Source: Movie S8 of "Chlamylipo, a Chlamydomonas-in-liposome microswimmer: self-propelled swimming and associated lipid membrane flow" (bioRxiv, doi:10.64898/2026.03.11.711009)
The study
The authors enclose a living green alga, Chlamydomonas reinhardtii, which has two flagella, inside a giant lipid vesicle (liposome), making what they call a "chlamylipo". They examine how the enclosed cell's activity affects the vesicle, its membrane and the fluid on both sides.

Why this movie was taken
To make the fluid inside the liposome visible. Tiny fluorescent beads were enclosed together with the cell as tracers (small bright spots). Single greyscale panel, 240 x 251 pixels, no printed clock or scale bar. The cell body's chloroplast is autofluorescent; in other experiments the membrane carries a green fluorescent lipid, but its labelling here is not stated. Beads are observed in a focal depth of about 1 µm. The movie covers 1 s, played at 1/20 speed. Companion movies were taken at 600 fps, which fits the 601 frames. The strain is not stated for this movie (probably wild type).

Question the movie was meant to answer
Do the beads inside the liposome move over one second, and if so, how, relative to the enclosed cell?

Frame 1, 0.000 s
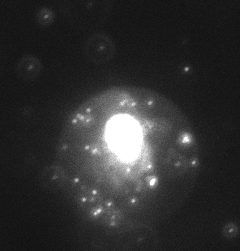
A single Chlamydomonas cell sits inside a giant lipid vesicle, sharing its small sealed volume of fluid with tracer beads. The cell's chloroplast autofluorescence saturates the image, so the oval marks the cell body but hides its internal polarity. The two flagella are unlabelled and cannot be seen. In free-swimming Chlamydomonas they normally beat about 50 times a second in a breaststroke, pulling the cell forward. At this scale viscosity dominates and inertia is negligible, so fluid moves only while something drives it. Inside a closed vesicle, fluid pushed one way must return another way, and a fluid lipid membrane may itself be dragged along.

The experiment asks whether the beads merely jiggle by Brownian motion or are carried in directed paths by flow from the cell. The vesicle now appears roughly round and about three to four times as wide as the cell, with no obvious flagellum-driven protrusion of the membrane. The cell lies somewhat off centre, leaving uneven gaps for flow. Beads, some clustered, are scattered from beside the cell to near the membrane, so they can sample much of the interior. A few beads, mostly defocused, lie outside and offer a comparison with the external fluid. One frame cannot show whether the flagella are beating or the fluid is moving.

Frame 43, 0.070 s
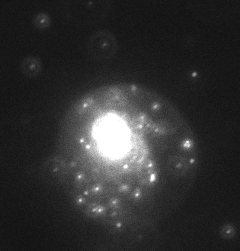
The fluid inside the vesicle is being driven, very probably by beating flagella, because the enclosed cell seesaws with a regular stroke and nearby beads travel on coherent paths. The body surges forward five times in 70 ms, about 13 ms apart, each time by roughly a sixth of its length and oblique to its long axis, and falls back between surges. This fits alternating power and recovery strokes, although the flagella remain invisible. The strokes gain no lasting forward ground here; instead the cell drifts sideways by about a fifth of its width.

The beads do not simply follow the cell. Those on the side it approaches are pushed ahead of it but are being caught up, as fluid is squeezed toward the membrane, and a cluster near the leading membrane slides along its curve by about a third of a cell width. Beads farther away move less and in varied directions. The strongest motion near the cell favours flow over Brownian motion alone.

At the set-back at 0.040 s the membrane ahead forms a small point for a few milliseconds, perhaps pushed by a flagellum. Outside beads move in differing directions, so stage drift cannot explain everything; whether the membrane transmits flow to them remains unclear.

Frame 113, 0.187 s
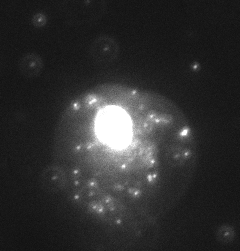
The cell is swimming in a steady back-and-forth gait, and the fluid circulates around it. Its body surges nine times in this interval, about 13 ms apart (near 77 strokes a second), each time by about a fifth of its length, yet the strokes together carry it only about that far ahead. The regular rhythm supports the earlier reading of power and recovery strokes and is faster than the usual 50 or so, though the flagella themselves are unseen.

Beads near the membrane move toward the pole the cell is approaching, on both sides. The bright cluster slides along the membrane's curve, and a bead ahead of it rounds toward that pole, covering about half a cell width. On the opposite side, beads beside the cell appear to slip rearward, then drift forward again, while a bead nearer the membrane probably travels forward almost a cell length. Such shared directions are hard to explain by Brownian motion, and the opposing streams fit recirculation in a sealed volume. Beads well behind the cell shift much less, so the flow is probably weaker there.

Around set-backs at about 0.127 and 0.140 s the membrane ahead, on the narrow-gap side, bulges outward with a bead in the bulge, perhaps pushed by a flagellum.

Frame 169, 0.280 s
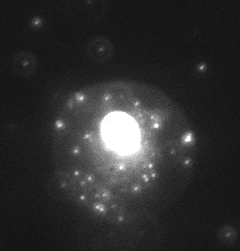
The cell keeps beating but stops gaining ground, while the fluid near the leading membrane changes course. Seven forward strokes follow one another about 13 ms apart, each by about a fifth of the body length, and the stroke-averaged position hardly changes near the leading side of the vesicle. The interval happens to end at the back of a stroke. Thrust here may be balanced by the nearby membrane or by return flow; neither is resolved.

Beads do show lasting motion. The cluster ahead first continues forward, then turns and slides along the membrane toward the narrow-gap side by about half a cell width, while a neighbour is probably swept farther rearward within about one stroke near 0.250 s. Opposite, membrane-side beads drift rearward for part of the interval. Distant beads behind move less.

A dent beside the leading pole, present at 0.187 and 0.200 s, is gone within about one or two strokes, and toward 0.280 s the narrow-gap side of the membrane is distorted at set-backs, so the flagella probably reach it. Several outside beads drift away from the vesicle on opposite sides, and one then partly returns. Stage drift cannot explain that, and motion transmitted through the membrane is possible.

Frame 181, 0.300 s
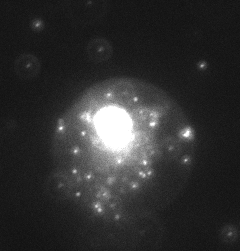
The cell completes one stroke cycle and starts another. It advances about a fifth of its length in 7 ms, falls back by 0.293 s, then regains the ground by 0.300 s. This roughly 13 ms cycle continues the earlier rhythm and fits flagellar power and recovery strokes; averaged over it, the body stays in place.

The bead group near the membrane ahead shows the drive most directly. It moves rearward and inward by about half a cell width, ending against the cell's flank. Its fastest steps come as each advance begins, and it does not retrace them when the cell recoils. A flagellum sweeping fluid back while pulling the cell forward would produce this, although direct flagellar contact is possible.

The bead just behind the cell follows its back-and-forth motion with smaller amplitude, as expected for viscously dragged fluid. Beads on the opposite flank and farther behind shift slightly forward, consistent with return flow. Such stroke-timed motion is hard to attribute to Brownian motion.

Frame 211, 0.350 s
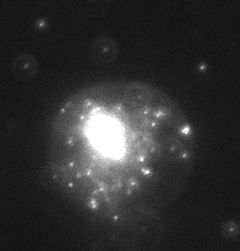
The cell turns its strokes sideways and swings toward one flank, while fluid on that side streams forward past it. Four strokes continue at the same 13 ms rhythm, but their direction rotates until they point well away from the long axis. Averaged over strokes, the body moves sideways by about a quarter of its width and slips back by less than a tenth of its length, and its long axis tilts. Uneven beating of the two flagella, steering by the nearby membrane or a roll of the body that turns the beat plane could do this; none is resolved.

A bead along the membrane on that flank moves steadily forward by nearly half a cell width, despite the cell's jerky motion. Its neighbours follow, less so toward the rear. The bead group that had come against the flank now moves forward to the leading pole, so its earlier rearward sweep was not lasting one-way pumping. A bead ahead moves rearward toward the opposite flank, where others shift little. This organised pattern suggests asymmetric circulation around the cell, not Brownian motion. The leading membrane alternately flattens and rounds, perhaps under changing fluid pressure or flagellar contact.

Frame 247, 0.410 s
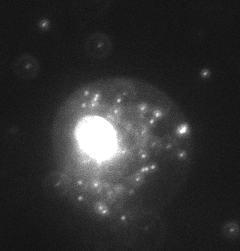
The cell keeps swinging toward one flank, parting the fluid ahead of it. Its strokes continue about every 13 ms and still point largely sideways; stroke by stroke it shifts by about a quarter of its width toward that flank, with no clear net gain or loss along the stroke axis. Its elongated outline becomes rounder near 0.380 s, probably because the body tilts or rolls out of the focal plane. Unequal flagellar beating or such a roll could steer it, but the flagella are unseen.

On the flank it approaches, a bead near the leading pole moves forward by about a third of a cell width, while two beads toward the rear go about half a width the other way. Such divergence fits fluid squeezed out of a narrowing gap. Beads behind the cell drift across toward the opposite flank, where several edge forward, consistent with weaker return flow.

Outside, beads ahead and to the side drift differently while another barely moves; transmission through the membrane remains possible, not shown.

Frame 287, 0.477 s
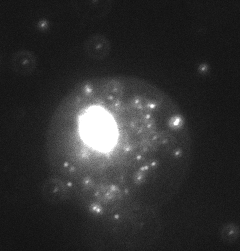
The cell gathers forward drift and moves toward the leading membrane, while much of the fluid streams the same way. Strokes continue about every 13 ms; until about 0.430 s they gain little, then each leaves the body farther ahead, for a net advance of nearly a fifth of its length. The last forward stroke, from 0.467 to 0.473 s, alone covers about that much before recoil. The stroke direction also swings back toward the long axis.

The flow does not simply copy this timing. Two beads toward the rear of the near flank move steadily forward and outward throughout, the farther-travelling one by over half a cell width, reversing their earlier rearward path. Across the vesicle, the bright cluster goes forward by about a quarter of a width. Beads behind drift toward the near flank, and those ahead shift toward the membrane. The leading membrane itself creeps forward slightly, so part of this shared motion may be the vesicle moving; return flow may run outside the thin focal plane.

A faint membrane shoulder near the leading pole appears around 0.455–0.465 s and is rounded by 0.477 s, perhaps from flagellar contact or fluid pressure.

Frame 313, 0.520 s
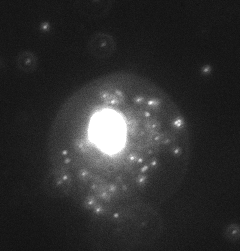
The cell strokes strongly, and the leading membrane moves out of step with it. The body advances at about 0.487, 0.500 and 0.513 s and recoils between, each time by about a fifth of its length. The 13 ms repeat is the same stroke cycle as before. Averaged over strokes, the cell gains about a tenth of its length and shifts back toward the wide-gap side by about a fifth of its width; outside beads share some of that sideways shift, suggesting slight common drift.

The membrane ahead peaks outward at the set-backs at about 0.480 and 0.493 s and flattens when the cell advances. At 0.493 s a blurred bright spot lies beyond the former edge for a few milliseconds, perhaps a bead carried by a flagellum. This timing fits flagella reaching forward as recovery ends and the power stroke begins. In a companion movie of another vesicle with labelled membrane, protrusions likewise peak when the cell is set farthest back.

Rear beads on the near flank still stream forward, up to a third of a cell width, while a bead beside the cell's rear on the opposite flank slips back about a quarter, restoring evidence of return flow.

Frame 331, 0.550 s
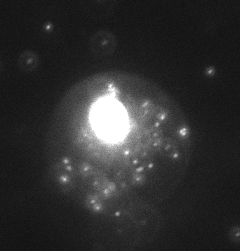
The cell strokes forward without gaining ground on average, yet pumps fluid rearward on its wide-gap flank. Its body is forward at about 0.527, 0.540 and 0.550 s and set back between, by up to a quarter of its length; averaged over strokes it moves only sideways, toward the wide-gap side. On that flank, forward beads jump rearward with each advance but recover only part of the way during recoil, for a net shift of up to half a cell width. The bright cluster at the membrane shifts rearward too, by roughly a fifth. That fits power strokes moving more fluid than recovery strokes return.

A blurred, streaking bead ahead swings out toward the membrane during recoils and back during advances, so it is probably close to, or carried by, a flagellum. The membrane there has a dent and shoulder at 0.525–0.530 s, then rounds.

Beads on the opposite rear flank now slip rearward by about a fifth of a width, while some nearer the cell's tail move forward, suggesting recirculation along the axis. Outside beads shift slightly sideways, mostly together, so small sideways motions are less certain.

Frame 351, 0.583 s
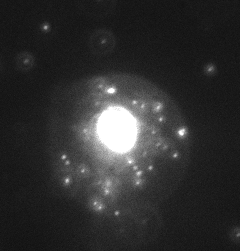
The cell continues its forward and backward strokes without net advance, and fluid slips past it each time. It is set back near 0.560 s, forward at 0.563 s, set back at 0.570 s, forward at 0.577 s, and ends at the back of a stroke at 0.583 s. Each swing is about a fifth to a quarter of its length, and the stroke-averaged position changes little, so this is the same gait rather than a retreat.

On the wide-gap flank, a bead jumps forward as the cell falls back, dips rearward as it re-advances, then moves forward again, as counterflow around a moving body would do. The bead just behind the cell is pushed back most of the way with it, those beyond progressively less, and they return with each advance, as expected of viscous flow. Beads near the membrane on the wide-gap flank barely move, so the rearward shift made there earlier is kept, while two on the opposite rear flank edge forward.

The bead group ahead stays near the membrane as a gap opens, so it is not fixed to the cell body; contact with a flagellum remains possible.

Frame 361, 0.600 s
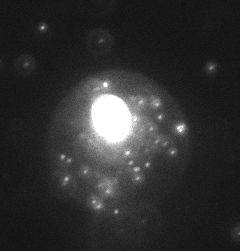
The cell makes two quick power-stroke-like advances, continuing in place. It surges forward by about a fifth of its length by 0.587–0.590 s, slips most of the way back by 0.597 s, then surges again by 0.600 s. Because the interval runs from the back of one stroke to the front of another, the body looks a quarter-length ahead, but averaged over strokes it has hardly moved.

The fluid near its axis is carried along. The bead just behind the cell moves forward by well over half as far as the cell, and those beyond progressively less, reversing the previous push. The bright bead group ahead is pushed toward the membrane with each surge, but less than the cell, so the gap narrows. Beads on the wide-gap flank edge forward only slightly, while a blurred bead beside the opposite flank moves rearward, a limited sign of return flow.

The membrane ahead forms a corner at 0.592 s, as the cell falls back, and is round at both advances, which supports flagella reaching outward late in recovery.

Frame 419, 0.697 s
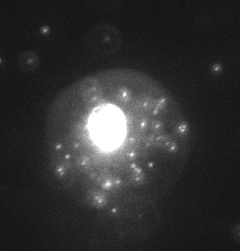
The cell keeps stroking about every 13 ms and, at two successive set-backs, the leading membrane is pushed outward, the clearest protrusion so far. At 0.633 s, with the body at the back of its stroke, the membrane ahead forms a peak with a blurred bead group at or beyond its former edge, probably the bead that had been ahead of the cell. One stroke later, at 0.647 s and again at the set-back, that group has been pulled back by about half a cell length, while a blunter peak remains. Such a fast reversal suggests a flagellum is carrying it while pressing on the membrane, though the flagellum is unseen. Near 0.665 s, with the cell forward, the membrane has a dented shoulder, and by 0.697 s it is round although the cell is set back, so not every stroke deforms it in this plane.

Forward beads on the wide-gap flank move opposite to the body, as expected of stroke-driven counterflow. Opposite rear beads instead drift forward by up to about a quarter-width, mostly steadily. Averaged over strokes, the cell gains under a tenth of its length and swings toward the narrow-gap side by about a fifth of its width; outside beads shift the other way together, probably common drift.

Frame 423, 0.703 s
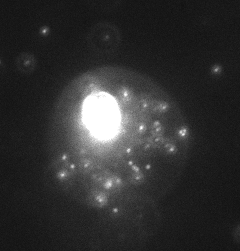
The cell makes a strong forward stroke, and the fluid answers with the clearest recirculation so far. Within about 7 ms the body advances by a quarter of its length and slightly sideways, fastest at the start, as a power stroke would drive it, regaining the ground just lost.

Beads on both flanks stream rearward. Two on the narrow-gap flank go about a third of a cell width, undoing their recent forward drift, and forward beads on the wide-gap flank go up to about as far. Close behind the cell, beads instead follow it forward, less with distance. If the cell is a typical 10 µm, the fastest beads cover over 2 µm, far beyond Brownian motion.

The membrane ahead shifts slightly outward while the narrow-gap side draws in, so it does not always flatten on advances; fluid pressure or flagellar contact could do this. Outside, a bead ahead moves away forward while one on the narrow-gap flank moves outward, so flow transmitted through the membrane is plausible.

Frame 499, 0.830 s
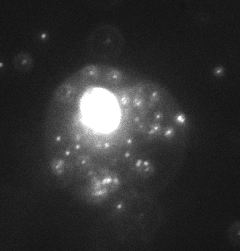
The cell keeps stroking, with a small net advance, while the surrounding fluid drifts steadily toward its leading pole along both flanks. Ten forward strokes pass, about 13 ms apart and each about a fifth of the body length; together they carry the body about an eighth of its length ahead.

The bright cluster near the wide-gap membrane and the beads on the narrow-gap flank move forward by a third to nearly half a cell width, largely without reversing with the cell. The leading membrane advances by only about a tenth of a width in the same time, so this is mostly net flow inside the vesicle beneath the oscillation, not just the vesicle moving. Beads also collect ahead of the cell, and in the last 22 ms two on the wide-gap side are swept toward its flank, perhaps by a flagellum, showing one possible return path; others may lie out of focus.

The membrane on the leading narrow-gap side is repeatedly distorted between about 0.745 and 0.790 s, with a corner at 0.745 s and a peak at 0.788 s, both around set-backs, again fitting flagella reaching outward as recovery gives way to the power stroke. It ends dented beside the inward-swept beads. Outside beads ahead drift rearward, so common drift cannot explain the forward stream inside.

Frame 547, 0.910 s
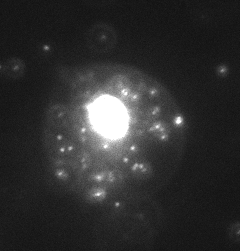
The cell strokes in place while the fluid on its flanks first slips rearward and then returns. Six strokes, still about 13 ms apart, leave its averaged position almost unchanged; it ends at the back of a stroke. Until about 0.870 s the bright cluster at the wide-gap membrane and a bead on the narrow-gap flank slip rearward by up to a fifth of a cell width, and afterward both move forward again. Because this reversal spans several strokes, it is a slower change in the flow and not simply fluid displaced by one retreat; a slow turn of the beat plane could cause it. The earlier forward stream was therefore not a steady circulation.

Two beads ahead slide along the leading membrane toward the narrow-gap side by about a quarter-width, then blur out. On that side the membrane is disturbed at 0.883 s and again at 0.910 s, at the set-back, when it looks distorted with haze beyond its former edge, perhaps pushed by an unseen flagellum. Nearby outside beads move differently, one rearward and another outward, so external flow is plausible.

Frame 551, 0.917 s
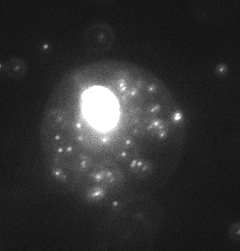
The cell makes a sharp power-stroke-like advance, and the distorted leading membrane springs back to a smooth arc. The body moves forward and toward the narrow-gap flank by about a quarter of its length in 7 ms, with well over half of that in the first step. The haze that protruded past the membrane on that side is gone after the same first step. This fits unseen flagella reaching outward as recovery ends and then sweeping back in the power stroke, with membrane tension restoring the curve.

Fluid close to the cell is dragged along. Three beads behind and one at its narrow-gap flank move about half as far as the body, while those near the rear membrane barely move. Wide-gap beads also go forward, by about a tenth of a cell width, unlike the rearward stream at 0.703 s, so the flow pattern changes over the movie while the stroke itself stays regular. A faint bead near the narrow-gap membrane slips rearward by a similar amount, the only clear hint of return flow in this plane. Outside beads shift far less.

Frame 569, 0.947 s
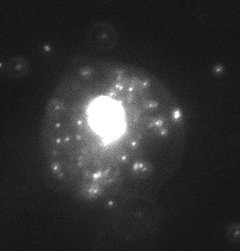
The cell strokes in place while one flagellum probably pushes repeatedly at the leading membrane. The body is set back at 0.923 s, forward by 0.930 s, set back at 0.937 s, forward at 0.940 s, and back again at 0.947 s. Each swing is about a fifth of its length or slightly more, and the averaged position hardly changes, so the same roughly 13 ms stroke cycle continues.

The membrane ahead, on the narrow-gap side, forms a corner at 0.922 s and a sharper one at 0.932 s, with a bead at its tip, and rounds at both advances. A bead reappears ahead of the set-back cell at 0.947 s. This strengthens the case for a flagellum pressing outward around the turn from recovery to power stroke, though it remains unseen.

Narrow-gap beads advance by up to a third of a cell width without retracing their path when the cell surges, so net flow underlies the oscillation here. Beads behind are pushed slightly rearward, while the bright wide-gap cluster moves less, showing asymmetric flow. Outside beads shift slightly in differing directions, so common drift alone is not the cause.

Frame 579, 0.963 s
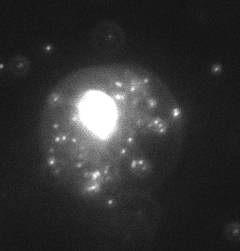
The cell makes two more power-stroke-like advances in the same rhythm. It is forward by about a fifth of its length, toward the narrow-gap flank, at 0.953 s, back at 0.960 s, and advancing again by 0.963 s. The repeat remains close to 13 ms, so the beat has not changed. Averaged over strokes, it gains almost no forward ground and edges toward the narrow-gap side.

Fluid close to the cell oscillates with it: the bead against its narrow-gap flank and those just behind move about half as far and mostly return. Farther out, two beads near the narrow-gap membrane instead advance steadily by about a fifth of a cell width, again revealing net flow beneath the oscillation. The bright wide-gap cluster barely moves.

The bead ahead disappears by 0.950 s as the leading membrane rounds, consistent with an unseen flagellum sweeping back. Outside, the bead ahead drifts sideways much farther than the others, so transmitted flow remains plausible.

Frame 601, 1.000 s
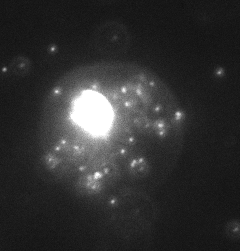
The cell keeps beating at the same strength while its body drifts toward the narrow-gap flank. It is forward near 0.967, 0.977 and 0.990 s and is advancing again at 1.000 s, with swings of almost a fifth of its length. Averaged over strokes, it gains little forward ground but moves sideways by about a ninth of its width, and its outline broadens at the end, so the body probably tilts or rolls; unequal flagellar beating is another possibility.

Fluid parts around the narrowing side, as at 0.410 s. A bead near the leading pole moves forward by about a fifth of a cell width without retracing, while beads toward the rear slip backward, mainly at the end. Forward beads on the wide-gap flank move rearward and outward by up to a quarter-width; one beside the cell jumps during a surge. Beads behind barely move.

Outside beads share some sideways drift, opposite to the cell's. Over the second, the internal beads move mainly with stroke-driven, slowly shifting flow, although three-dimensional circulation and the flagella remain unseen.

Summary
A *Chlamydomonas* cell sealed in a lipid vesicle stirs the fluid around it, very probably with its unseen flagella. At this scale flow needs continuous driving, so the beads respond almost immediately to the body's motion. The body surges about 79 times in the second, one stroke every 12–13 ms without a pause, each by about a fifth of its length and oblique to its long axis. Beneath the strokes, its averaged position circles slowly inside the vesicle, about once every 0.32 s; the swings toward one flank around 0.070, 0.410, 0.697 and 1.000 s belong to this slow cycle. Beads just behind are dragged with the body, while flank beads often counterflow, best seen at 0.697–0.703 s. The leading membrane peaks around several set-backs.

The vesicle itself travels forward by a little over half a cell length, while the cell keeps roughly its axial place inside. Over the whole second the membrane-side cluster and rear beads shift by similar amounts, so vesicle travel accounts for much of their net displacement. Over shorter spans flank beads outrun the vesicle (0.703–0.830 s) or move against it (0.520–0.550 s), so real, changing flow remains.

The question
Yes, the internal beads move, and their movement is linked to the cell. Many oscillate at the cell's own stroke rate. The closest usually move less far than the body, and those behind move less with distance. Flank beads often move oppositely as fluid is displaced, but at other times move with it (0.910–0.917 s). Steps of about a third of a cell width within 7 ms exceed Brownian motion. The movie therefore clearly shows cell-driven, stroke-timed flow plus slower drifts. A lasting net circulation is not established, because the slow drifts reverse, the focal plane is thin, some bead identities are uncertain, and flagella are unseen.

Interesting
1. *The vesicle travels with its cell, and outside fluid feels the beat.* Its leading edge advances by about 26 pixel-widths against a 46-pixel cell, roughly along the stroke direction, while outside beads move differently, arguing against stage drift. Several outside beads also oscillate faintly at the stroke rate but out of step with the cell, while another outside bead does not, which argues against vibration. Travel and transmission: fairly sure; mechanism (membrane flow or deformation): unsure. Test: track membrane and both fluids with paralysed-flagella mutants and stiffer membranes.

2. *The membrane ahead peaks around set-backs* (0.040, 0.493, 0.633, 0.787, 0.932 s), sometimes with a bead at the tip. Flagella probably press outward as recovery gives way to the power stroke; in a companion movie with labelled membrane the protrusions peak at the same turning point. Such non-reciprocal deformation could aid propulsion. Timing: fairly sure; contact: unsure here. Test: image labelled flagella and membrane together at 1000 fps or faster.

3. *The flow pattern shifts slowly, perhaps because the cell rolls.* The 0.32 s orbit, the turning stroke direction and the switch of wide-gap beads between counterflow and co-flow would fit a body rolling about three times a second, turning its beat plane in and out of focus. Two companion clips match this recording and are labelled median plane (about 0.66–0.72 s) and then flagellar plane (about 0.73–0.79 s), a quarter turn in about that time. Free cells roll at 1–2 Hz [PMC7617974]. Moderate confidence. Test: mark the eyespot or flagella and follow roll and flow together.

4. *The beat, near 79 per second, is faster than the 49 ± 5 Hz measured on held cells* [PMC7014799]. The companion clips sample it twice as often and give 77–78 Hz, so coarse sampling is not the cause, provided their stated 600 fps is right. Another enclosed cell, in a companion movie, beats near 52 Hz, so confinement alone does not explain it. Temperature, cell differences or a faster beating mode such as the 82 Hz antiphase state of a mutant [PMC7616080] might. Rate: fairly sure; cause: unsure. Test: compare the same strain free and enclosed, with the flagella visible.

